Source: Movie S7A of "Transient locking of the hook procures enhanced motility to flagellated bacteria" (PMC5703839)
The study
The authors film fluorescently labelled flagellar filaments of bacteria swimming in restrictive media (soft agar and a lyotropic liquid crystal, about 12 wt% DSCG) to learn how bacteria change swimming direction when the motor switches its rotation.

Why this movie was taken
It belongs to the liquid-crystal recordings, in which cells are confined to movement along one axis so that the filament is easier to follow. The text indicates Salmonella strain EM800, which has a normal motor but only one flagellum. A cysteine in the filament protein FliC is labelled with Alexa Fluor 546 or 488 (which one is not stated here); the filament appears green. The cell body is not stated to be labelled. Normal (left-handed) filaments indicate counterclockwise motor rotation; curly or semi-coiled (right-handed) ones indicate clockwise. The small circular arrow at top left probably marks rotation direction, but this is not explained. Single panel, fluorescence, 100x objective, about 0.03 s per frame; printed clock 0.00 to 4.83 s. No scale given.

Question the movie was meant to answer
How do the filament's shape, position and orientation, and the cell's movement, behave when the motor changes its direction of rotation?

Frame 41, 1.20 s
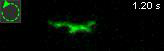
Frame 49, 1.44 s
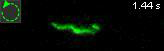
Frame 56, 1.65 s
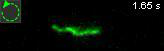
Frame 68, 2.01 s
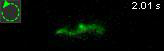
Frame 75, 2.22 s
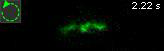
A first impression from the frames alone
The detached spot behaves like a mark fixed to the cell body. Frames: in the sheets a bright off-axis patch recurs under the arch at 0.69-1.23 s, above the strand at 1.77-2.01 s, on it at 2.07 s and below it at 2.22-2.34 s. By eye it always lies about 0.45-0.5 of the filament's length behind the leading end, although the filament's waves move past it. From 2.34 s it continues directly into the spot left exposed when the filament contracts. A similar patch at 3.57-3.84 s leads into the second detached spot, which then travels with the cell after reversal. Known: a turn of a rotating helix should shift along the axis, whereas a body-attached object should not. Inference: this may be FliC on the body (a stub flagellum, a bound fragment or a pole-associated patch) rather than the distal filament, as the notes proposed. It would act as an accidental marker for the unlabelled body. Identity across frames is judged by eye, and helical crests could mimic it.

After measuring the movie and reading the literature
A glowing spot probably rides on the cell body
In a film of one swimming Salmonella cell with a glowing tail, a small separate spot stays about one body length behind the front while the tail's waves run past it, so it most likely sits on the otherwise almost invisible cell body.

The test that would settle this, seeing the body itself in this cell, cannot be run on a one-channel movie. What follows concerns one cell.

A swimming bacterium with one labelled flagellum shows where its filament is, but usually not where its body is. Here a small separate spot seems to mark the body. In the first forward run, brightness aligned to the leading end has a fixed streak 22-24 pixels behind it through frames 1-78, well above a random-shift level (0.30 against 0.078). Shifting the search window still returns 23 pixels: 20 and 23 of 24 frames fall within 2 pixels in frames 23-46, against 3-11 of 24 for other windows. Frames 66-80 are less clean, 9-13 of 15 against 1-7 of 15. Meanwhile the filament's wave advances about a quarter turn per frame, so a helical crest should not stay put.

When the filament contracts, the spot is left behind. In frames 79-84 spot and free tip are visible together but apart, so it is not the tip. After reversal a spot leads the cell and keeps 59-63 pixels from the filament's far end in frames 147-162. Using the paper's 2.2 um pitch, the 23-pixel lag is about 2.9 um, near the body length the paper assumes.

Several results weaken this. Two separate peaks across the axis are resolved in only 12 of 78 frames between 23 and 100, so most of the streak is not a resolved spot. The second run is not tracked before frames 130-131, so the two detached spots may not be the same object. After reversal the gap to the filament is 8-16 pixels, not 23. A fixed peak also appears in 2 of 5 other movies, where a faint body meets the filament; constant distance alone is not proof. A clear detached spot appears in 0 of 5, although S2C was too noisy to test. I withdraw the claim that body roll stops with the motor: the spot also moved little across the axis while the motor was turning.

The paper does not mention the spot; it shows diffuse bodies and infers body rotation from filament traces. Earlier work with this strain shows a barely visible body and a cell growing a new flagellum. A short second flagellum or a surface patch is therefore an ordinary candidate, untested. Attachment to the body is about 80% likely; it is a labelling accident of modest interest.

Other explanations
1. Distal filament tip (about 4%). Against: tip and spot are seen together in frames 79-84 and 131-133.
2. Helical crest or out-of-focus turn (about 6%). For: the free tracker follows crests before frame 62, and two peaks are rarely resolved. Against: crests move 0.2-0.3 turn per frame; the spot remains when the coil has withdrawn.
3. Edge of a faintly labelled body or filament base overlapping it, without a discrete object (about 10%). For: S7B and S3A show a fixed peak at 18-20 px, Fig. 2 shows a diffuse body with the filament along it, and the leading half of S7A is brighter. Against: in the compact stages the object is compact and isolated; S7B 0/157. This rival may well explain the streak in frames 1-22 and 46-62.
4. Different objects in the two compact stages: not excluded, because run 2 is not tracked through. For: spot peak falls from 105-144 to 45-113 grey levels. Against: same 23-24 px lag near frame 131.
5. Image artefact: disfavoured.

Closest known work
Nearest: PMC5430758 (opened, passages). Same strain EM800 and FliC T237C label; body barely visible; one cell grew a new flagellum after breakage. Differs: cells fixed to glass, no swimming body-fixed spot in the passages read. Left as new: one accidental mark in one swimming cell.
PMC5703839 (opened, source): body rotation inferred from filament traces, diffuse bodies visible. Differs: no marker.
PMC5711944 (opened, passages): P. putida filaments push, pull or wrap; rotation from kymographs across the body. Differs: species, no accidental spot in the passages read.
PMC7332011, PMC5951861, PMC6126814, PMC3917375: search openings only, not opened.

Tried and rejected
Free back-tracking from frame 81 (locks onto crests before about 62) and from 136 (fails before 131), a check. First kymograph cropped the filament and was redone. Haze between spot and filament after reversal (about 10 against 1 grey level) could be blur. Distal centroid after frame 80 in a check is invalid. Two-peak detection across the axis resolves too few frames to quantify opposition between spot and filament. Roll stopping with the motor: withdrawn. Component detection in S2C swamped by noise.

